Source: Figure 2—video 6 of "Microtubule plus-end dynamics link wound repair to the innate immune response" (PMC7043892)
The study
The authors wound the main epidermal syncytium (hyp7) of living young adult worms, immobilised with levamisole, using a short 405 nm laser pulse. They film the subcellular response and ask how the cytoskeleton relates to wound repair and the innate immune response.

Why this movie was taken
To compare two cytoskeletal markers quantitatively at one wound. Left: confocal film of a worm expressing, in the adult epidermis, EBP-2::GFP (EB1, green; binds growing microtubule plus ends) and Lifeact::mKate2 (filamentous actin, red). No tubulin RNAi is mentioned. Right: a fixed kymograph of the wound, with position along the anterior-posterior axis (about 3-8 µm) against time (0-12 min, upwards), normalised to the maximal intensity of both signals. A white horizontal bar moves along it in step with the film. The paper's related kymograph uses green for EB1 and red for actin; the exact colour scale here is not given. The laser spot was about 1.8 µm across on the confocal. No scale bar on the left; the moment of wounding is not marked.

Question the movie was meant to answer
Where and when do the EB1 and actin signals change around the wound, and how do the two compare in space and time?

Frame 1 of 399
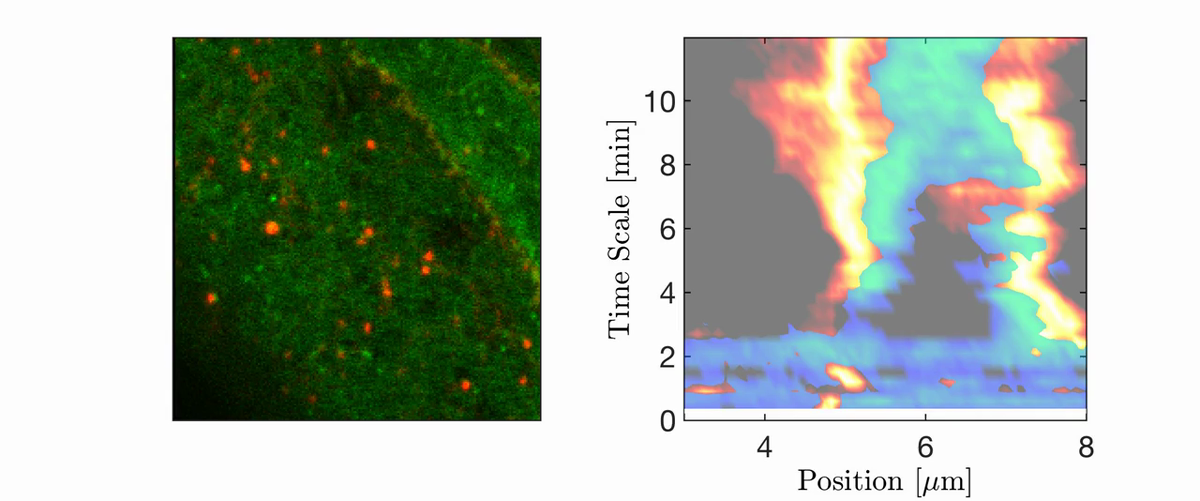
The epidermis filmed here is hyp7, a giant syncytium that covers most of the worm as a thin sheet under the cuticle. With no cell borders within it, a puncture has to be closed by one shared cytoplasm reorganising itself, rather than by neighbouring cells crawling in. EBP-2 rides on growing microtubule plus ends, so local enrichment reports where microtubules are polymerising or where EB1 is being concentrated, while Lifeact reports filamentous actin. In other studies of this epidermis, wounding triggers an actin ring that closes around the wound, built by CDC-42 and Arp2/3-dependent polymerisation and restrained, not driven, by non-muscle myosin (PMC7855202). The experiment asks how plus ends are arranged relative to that actin.

For now the epidermis looks intact. EBP-2 is spread through the cytoplasm as a grainy haze with a few small spots, some probably plus ends, and shows no focus. Lifeact marks scattered puncta but no ring; these could be actin-rich vesicles or reporter accumulated in endolysosomes. Two roughly parallel lines carrying both signals flank an EBP-2-richer strip, probably the seam and its junctions with hyp7. The precomputed kymograph changes abruptly near 2.5 min. Because it is normalised to maximal intensity, that probably marks when the wound outshines its surroundings, and the puncture itself may be earlier.

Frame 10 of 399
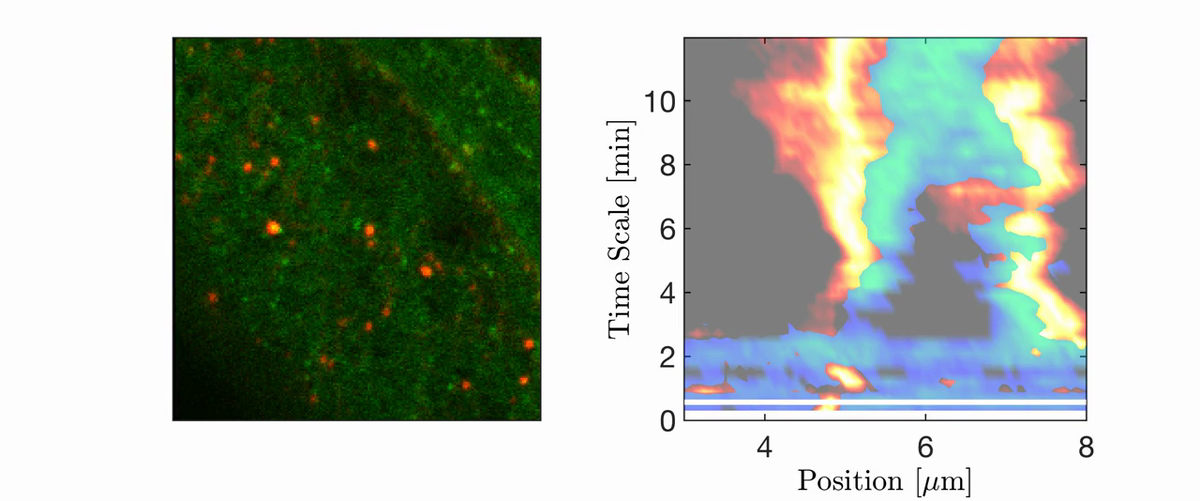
Hyp7 shows no puncture yet: the time bar has reached only about 0.6 min, and neither EBP-2 nor Lifeact has gathered around any point. What this interval shows is the baseline turnover of the syncytium. The EBP-2 spots have a different arrangement against the same cytoplasmic haze, as expected if plus ends grow for a few seconds and then lose their EB1 caps. No spot can be followed: successive images are about 17 s apart, and plus ends in the lateral epidermis grow at about 0.3 µm/s in other work, which also found that levamisole, used here, can inhibit EBP-2 dynamics (PMC5053806).

The Lifeact puncta behave as a mixed population. The largest, and several other bright ones, hold their places, while smaller neighbours shift, fade or appear, which fits vesicles that are partly tethered and partly mobile, moving in the cytoplasm or in and out of focus. The seam-side lines look fainter, probably from a slight focus change rather than junction remodelling. The brief hot patches low in the kymograph may therefore be such puncta crossing the sampled line, not an early wound response.

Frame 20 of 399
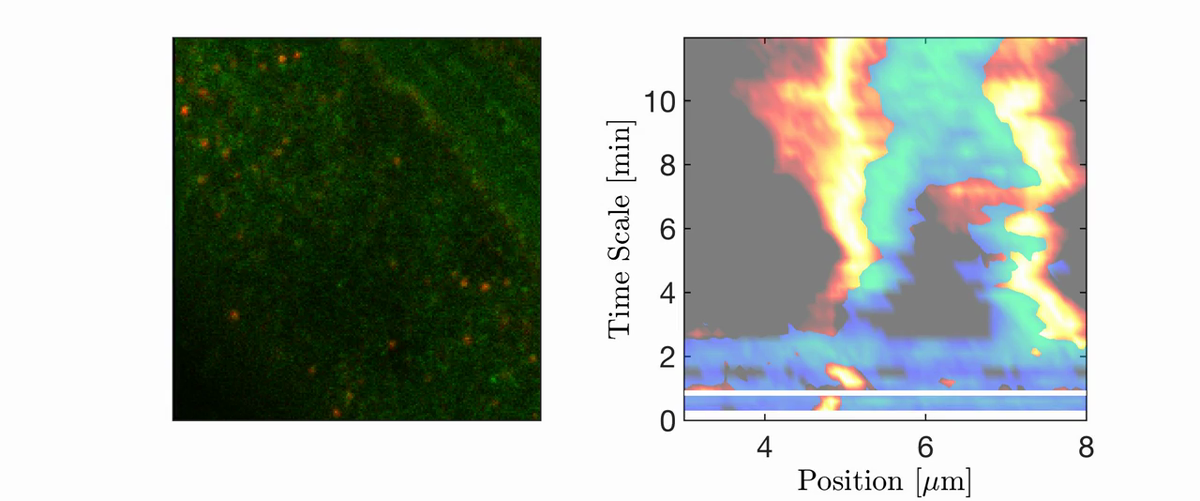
Hyp7 shows no EBP-2 cluster, no actin ring and no local gap about 0.85 min into the film. EBP-2 dims by nearly 30% across most of the field, Lifeact dims with it, and the largest Lifeact puncta disappear while a different set appears, including a loose group away from the seam. A loss shared by both reporters and spread over the whole sheet most likely means that the thin epidermis has shifted relative to the focal plane, so a different depth is being sampled. Simultaneous microtubule and actin disassembly would be a much less economical explanation. In another film of the same two markers the field also dims as the laser fires, so a puncture near this moment cannot be excluded, but there a dark mark appears at once and here none is visible.

The vanished puncta may simply lie above or below this plane, so their earlier steadiness is weak evidence for tethering. The seam-side boundary persists, fainter but close to its former place, which argues against large-scale tissue rearrangement. The sparse EBP-2 spots still fit baseline plus-end turnover, but their apparent decrease cannot be read as slower microtubule growth.

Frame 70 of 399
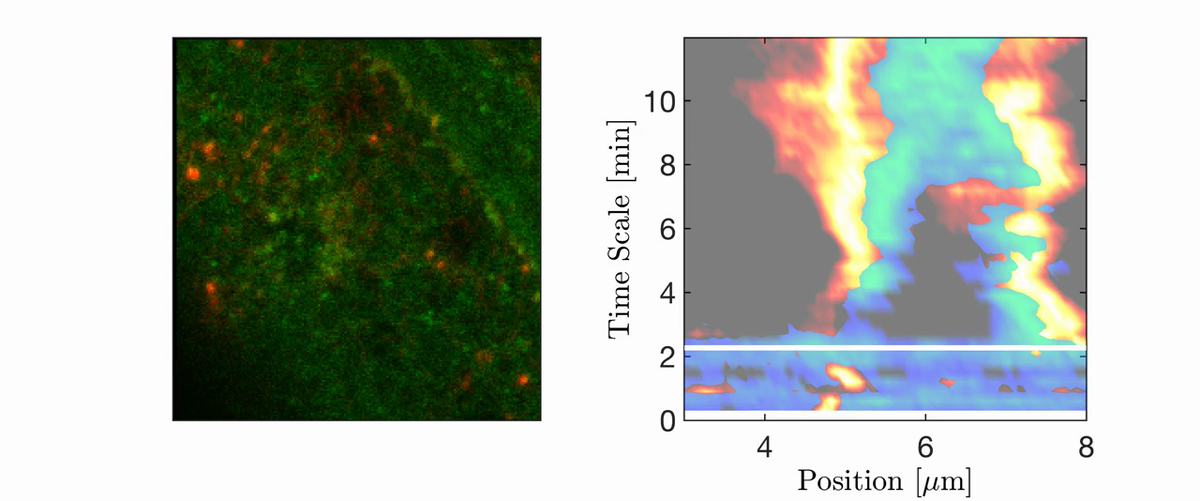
Hyp7 now shows its first visible local response to the puncture. Through about 1.7 min the sheet showed only drift in depth and turnover of puncta. A faint patch carrying both EBP-2 and Lifeact appears at about 2.0 min, and by about 2.3 min EBP-2-rich patches loosely surround a darker centre. Lifeact overlaps them, most clearly in a band on the seam-facing side. The darker centre could be displaced cytoplasm or laser bleaching, but bleaching would not enrich the surroundings.

The whole field also brightens by about half in this one step and the seam-side boundary sharpens, so most of the overall gain is an imaging change, probably a return to focus; the clustering around one site is not explained that way. Both reporters gather within tens of seconds, probably too fast for new expression, so recruitment or local polymerisation of existing protein is likely. Neither forms a closed ring, and their order is unresolved.

The puncture may be older than this response: in other films of this study, Lifeact starts to gather two to several minutes after the laser mark. What can be dated here is visible recruitment, not wounding.

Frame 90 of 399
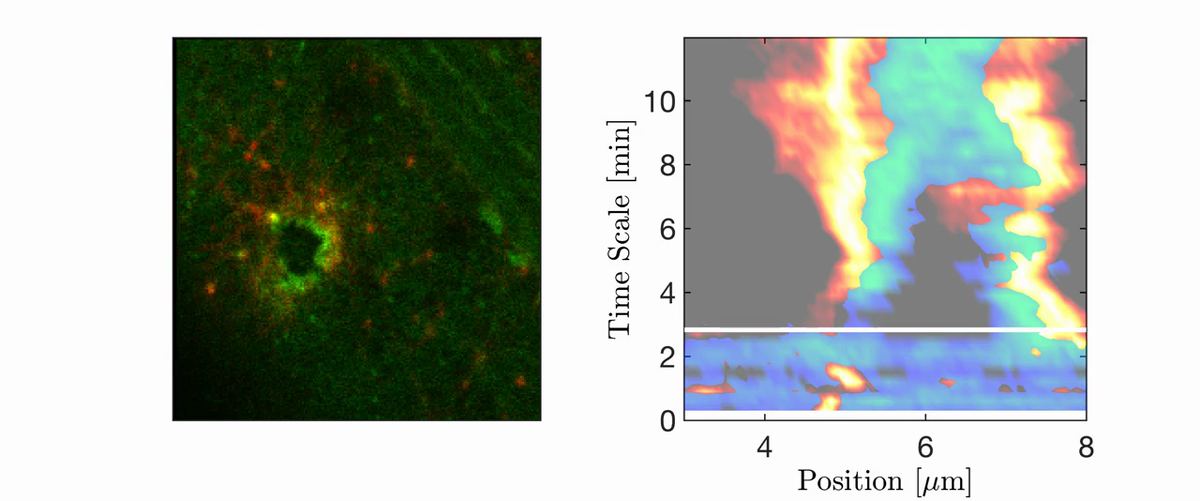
Hyp7 is assembling a layered cytoskeletal rim around the puncture. By about 2.5 min the loose patches have resolved into a ragged EBP-2 collar around a sharp dark gap, and by about 2.8 min the collar is brighter. EBP-2 concentrates along the inner margin, while Lifeact forms a broader, uneven halo that overlaps it and extends outward, with puncta and strands stretching away on one side. Plus ends may be growing toward or being captured at the wound edge, inside the actin, but the dense collar does not separate growing ends from EB1 held there another way.

The seam-side boundary fades as the collar brightens, so refocusing alone cannot explain the gain. The gap also deepens and persists, whereas bleached soluble EBP-2 should be replaced by diffusion, so cytoplasm is probably missing or excluded there. The gap has barely narrowed: recruitment precedes obvious closure. The outer strands could be actin drawn inward or newly assembled.

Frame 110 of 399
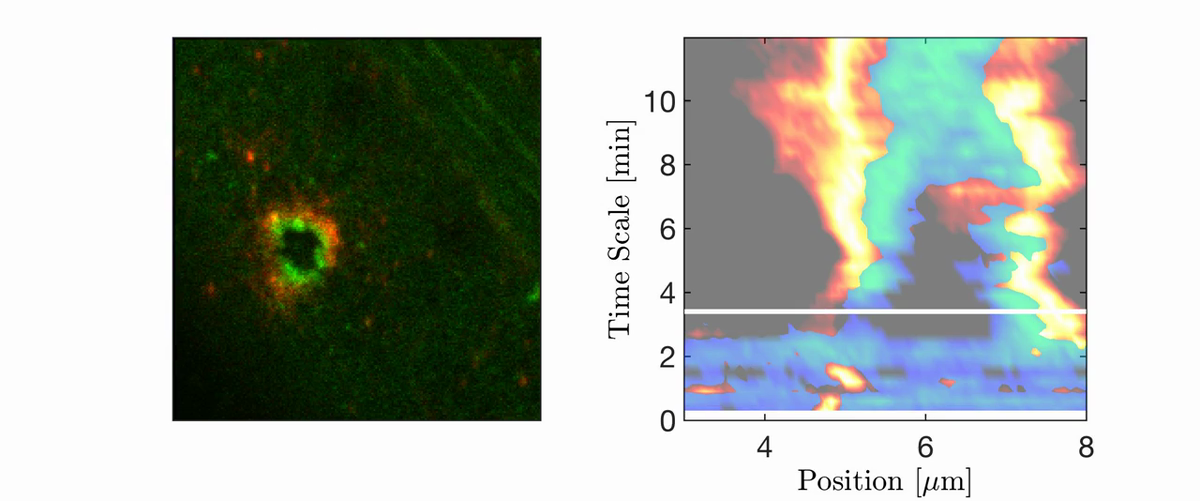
Hyp7 is sorting its wound rim into two concentric zones, with EBP-2 inside and actin outside, and both are moving inward. Between about 2.8 and 3.4 min the EBP-2 collar thickens and becomes more continuous along the gap's edge. Lifeact, a diffuse halo before, condenses into a brighter band just outside it, densest on the seam-facing side. Both remain thin on the side away from the seam, so the rim is still uneven. EBP-2 formed a recognisable collar before actin compacted, although both signals began gathering early. EBP-2 around the wound, relative to the field, stops rising at about 3.1 min while actin keeps accumulating.

This layout suggests that plus ends extend through the actin or are captured at the margin, while filaments assemble or are pulled together behind them. The outer strands thin as the band brightens, which fits inward flow of actin, but disassembly or a focus change could also remove them. Myosin-driven flow is not the expected default here, since in this epidermis the ring is built by Arp2/3-dependent polymerisation and restrained by myosin (PMC7855202). The gap's EBP-2 edge narrows by about 20% in diameter and the actin outline by about 10%, so closure has begun at both edges.

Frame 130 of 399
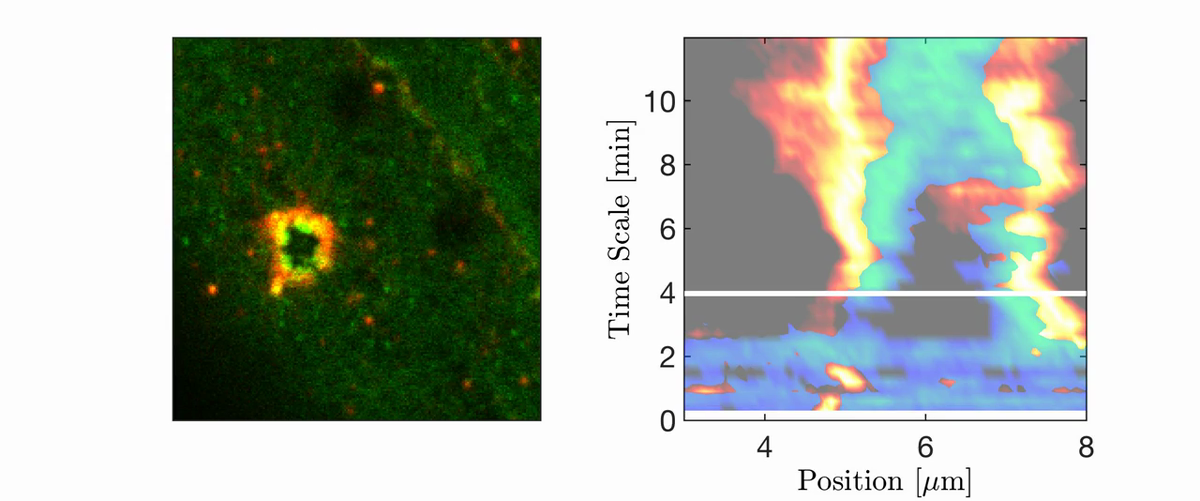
Hyp7 draws its rim further inward and now shows an actin ring on nearly all sides of the wound, heavily overlapping the EBP-2 collar. Until about 3.7 min EBP-2 lines the gap and Lifeact stays patchy outside it. By about 4.0 min Lifeact is strong on nearly all sides, with a short spur on the side away from the seam, while EBP-2 predominates only in a thin inner fringe.

Most of the jump in brightness is an imaging step: the whole field gains about half, the seam-side boundary sharpens, and rounded EBP-2-poor areas appear, perhaps nuclei. Relative to the field, total Lifeact around the wound hardly changes across that step, and EBP-2 does not rise. What does change is the layout: the halo shrinks and actin gathers into a tighter, more even band. The actin outline is now more than a tenth narrower than at 3.4 min, and the kymograph's probable actin moves inward on both flanks, supporting real compaction.

The gap is clearly smaller too, its edge lobed by EBP-2-rich projections, suggesting uneven advance. Faint outer strands remain visible, so their earlier thinning was weak evidence for inward flow.

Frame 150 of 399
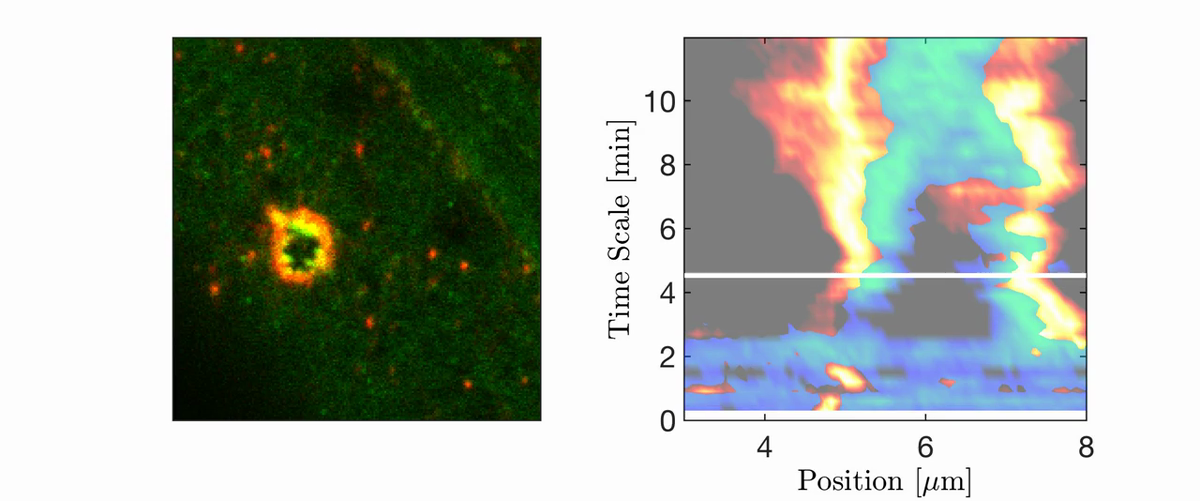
Hyp7 has consolidated its wound rim into a continuous actin ring by about 4.5 min, with EBP-2 still concentrated inside it. The cytoplasm and seam-side boundary dim slightly while the ring stays bright and becomes more even, so actin gathering at the wound cannot be only a focus change.

The rim remains dynamic. The spur on the side away from the seam shortens and disappears, the outline there rounds up, and another spur lengthens at a different corner. These may be actin strands being pulled in or anchor points under tension, but local assembly and disassembly would look similar.

EBP-2 forms a thick arc on the seam-facing margin and short teeth elsewhere, keeping the gap star-shaped. Their tips change position, which fits growing or captured microtubule ends probing the edge, though single ends are unresolved. Inward movement is slowing: the actin outline, about a quarter narrower than at 2.8 min, shrinks by only a few per cent in this interval, and the gap narrows slightly.

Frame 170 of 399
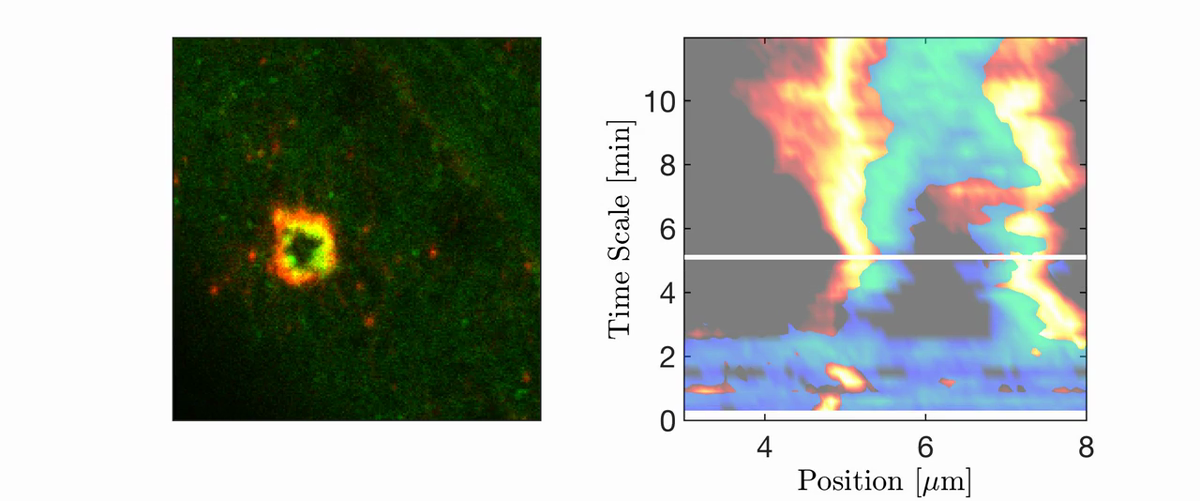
Hyp7 is now remodelling the inside of its wound rim more than shrinking the ring itself. Between about 4.5 and 5.1 min the outer actin boundary keeps nearly the same diameter, while the EBP-2 lining changes shape. Its thick seam-facing arc spreads along one flank until EBP-2 rivals or exceeds Lifeact there, and a compact EBP-2 spot stands out on the opposite inner edge. Several teeth merge or retract, leaving a less star-shaped gap that is at most slightly smaller.

Turnover within half a minute fits plus ends growing, stalling and being replaced at the margin, though EB1 held there in another way would look similar.

The longer spur shrinks into a blunt corner, so these protrusions are probably transient rather than stable anchors. Faint Lifeact strands reach outward from the ring, but their direction of movement is unclear. The surrounding cytoplasm and seam-side boundary fade, probably from a focus shift, so the slight softening of the ring is not evidence of actin loss.

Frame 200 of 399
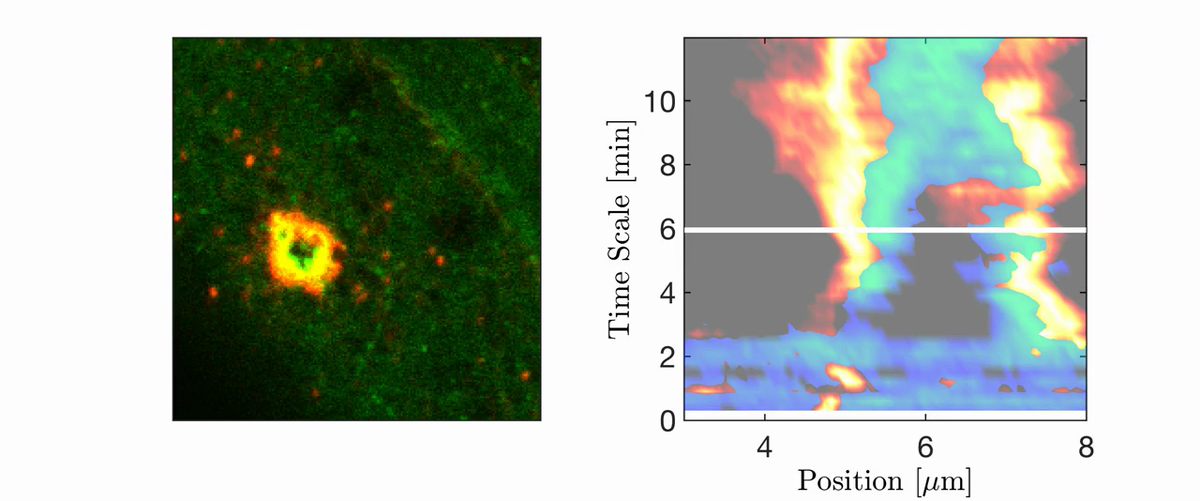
Hyp7 is now narrowing the gap from within, as its cytoskeletal rim thickens inward without the whole ring tightening. Until about 5.7 min the actin outline barely changes, while the EBP-2 lining shifts from the seam-facing flank to the side away from the seam. This continued redistribution fits turnover of growing or captured plus ends. By about 6.0 min the gap is visibly smaller and an EBP-2-rich tongue projects into it, yet the ring's outer edge is slightly larger and carries new blunt corners. A purse-string alone should shrink both edges, so local filling or inward extension of the rim probably contributes.

EBP-2 and Lifeact appear to overlap around most of the ring, but the whole field brightens by about 40% in the last step and much of the rim reaches the display limit, so the overlap and some of the narrowing are exaggerated. Relative to the field, neither marker around the wound gains noticeably in that step. Up to this time, however, the kymograph shows actin edging outward on one flank while probable EBP-2 signal extends inward, supporting a real separation of their movements there.

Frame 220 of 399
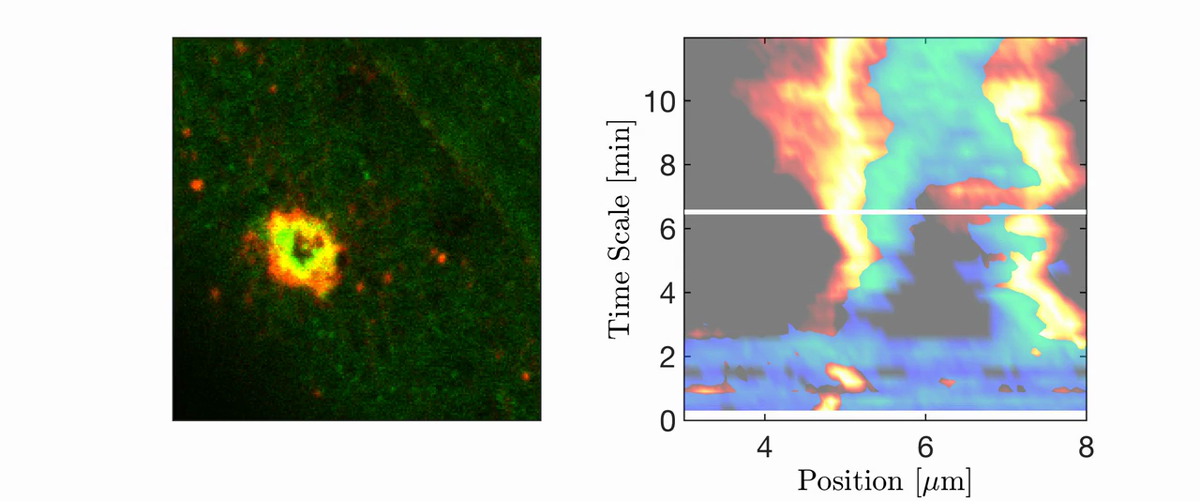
Hyp7 lets a little actin into the gap, so the simple arrangement of EBP-2 inside and actin outside is interrupted locally. Between about 6.0 and 6.5 min, Lifeact-rich material appears within the opening on its seam-facing side, beside a small EBP-2 spot. The kymograph likewise shows probable actin spreading inward from one flank. This could be new filament assembly on resealing membrane or cortex pulled inward, and a depth change could also expose it, since the cytoplasm and seam boundary dim. The rise is small and the gap keeps its size, so this is a local intrusion rather than filling.

EBP-2 meanwhile builds from a small spot into a broad patch on one flank, while the tongue that projected into the gap flattens into the rim. That tongue was therefore a transient projection rather than steady filling. Plus ends are probably still turning over or being captured at different points.

The outer actin outline stays nearly the same size and keeps a prominent corner. Diffuse Lifeact patches also appear outside the ring, away from the seam, but whether they feed it is unclear.

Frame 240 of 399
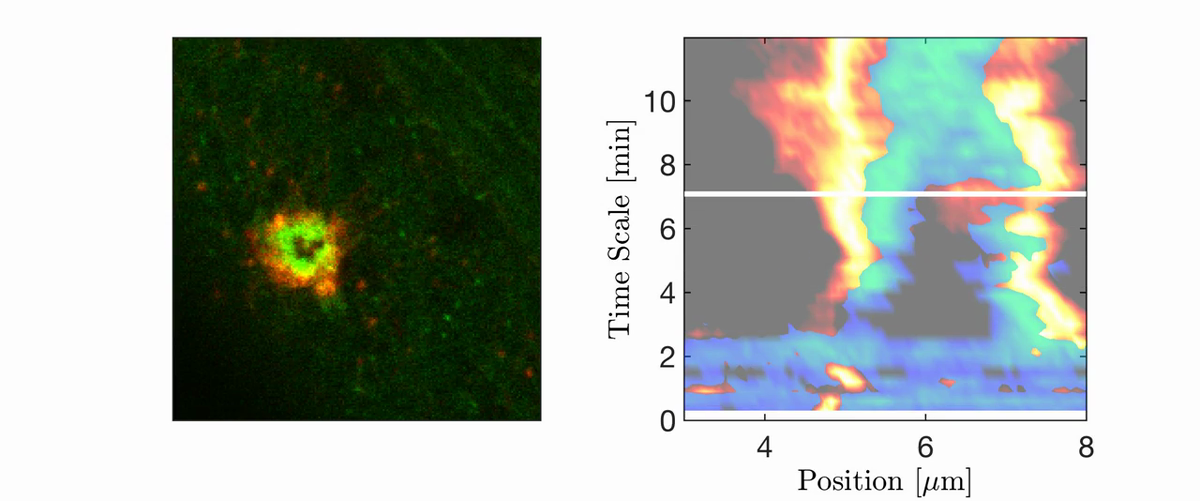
Hyp7 adds EBP-2 to the inner part of its wound rim while the gap stays open. Between about 6.5 and 7.1 min, the EBP-2 patch on one flank becomes part of a thicker, nearly continuous inner collar, and EBP-2 around the wound rises relative to the field. Plus ends may be spreading along the margin, or more EB1 may be captured there.

Lifeact seems to fade out of the overlap and into a looser, patchier outer band. Relative to the dimming field, however, the total Lifeact around the wound stays nearly constant while the outline widens slightly. The rim had also been close to the display limit, which made the two markers look more mixed than they were. Redistribution and clearer separation therefore fit better than net actin loss. The seam-side boundary fades, so depth contributes too.

The prominent corner becomes a rounded Lifeact focus with faint EBP-2 beyond it, while fine Lifeact strands fan out from the seam-facing side. These could be cortex under tension or newly assembled actin; their direction of movement is unresolved.

Lifeact within the opening weakens, though the kymograph shows probable actin crossing part of the gap.

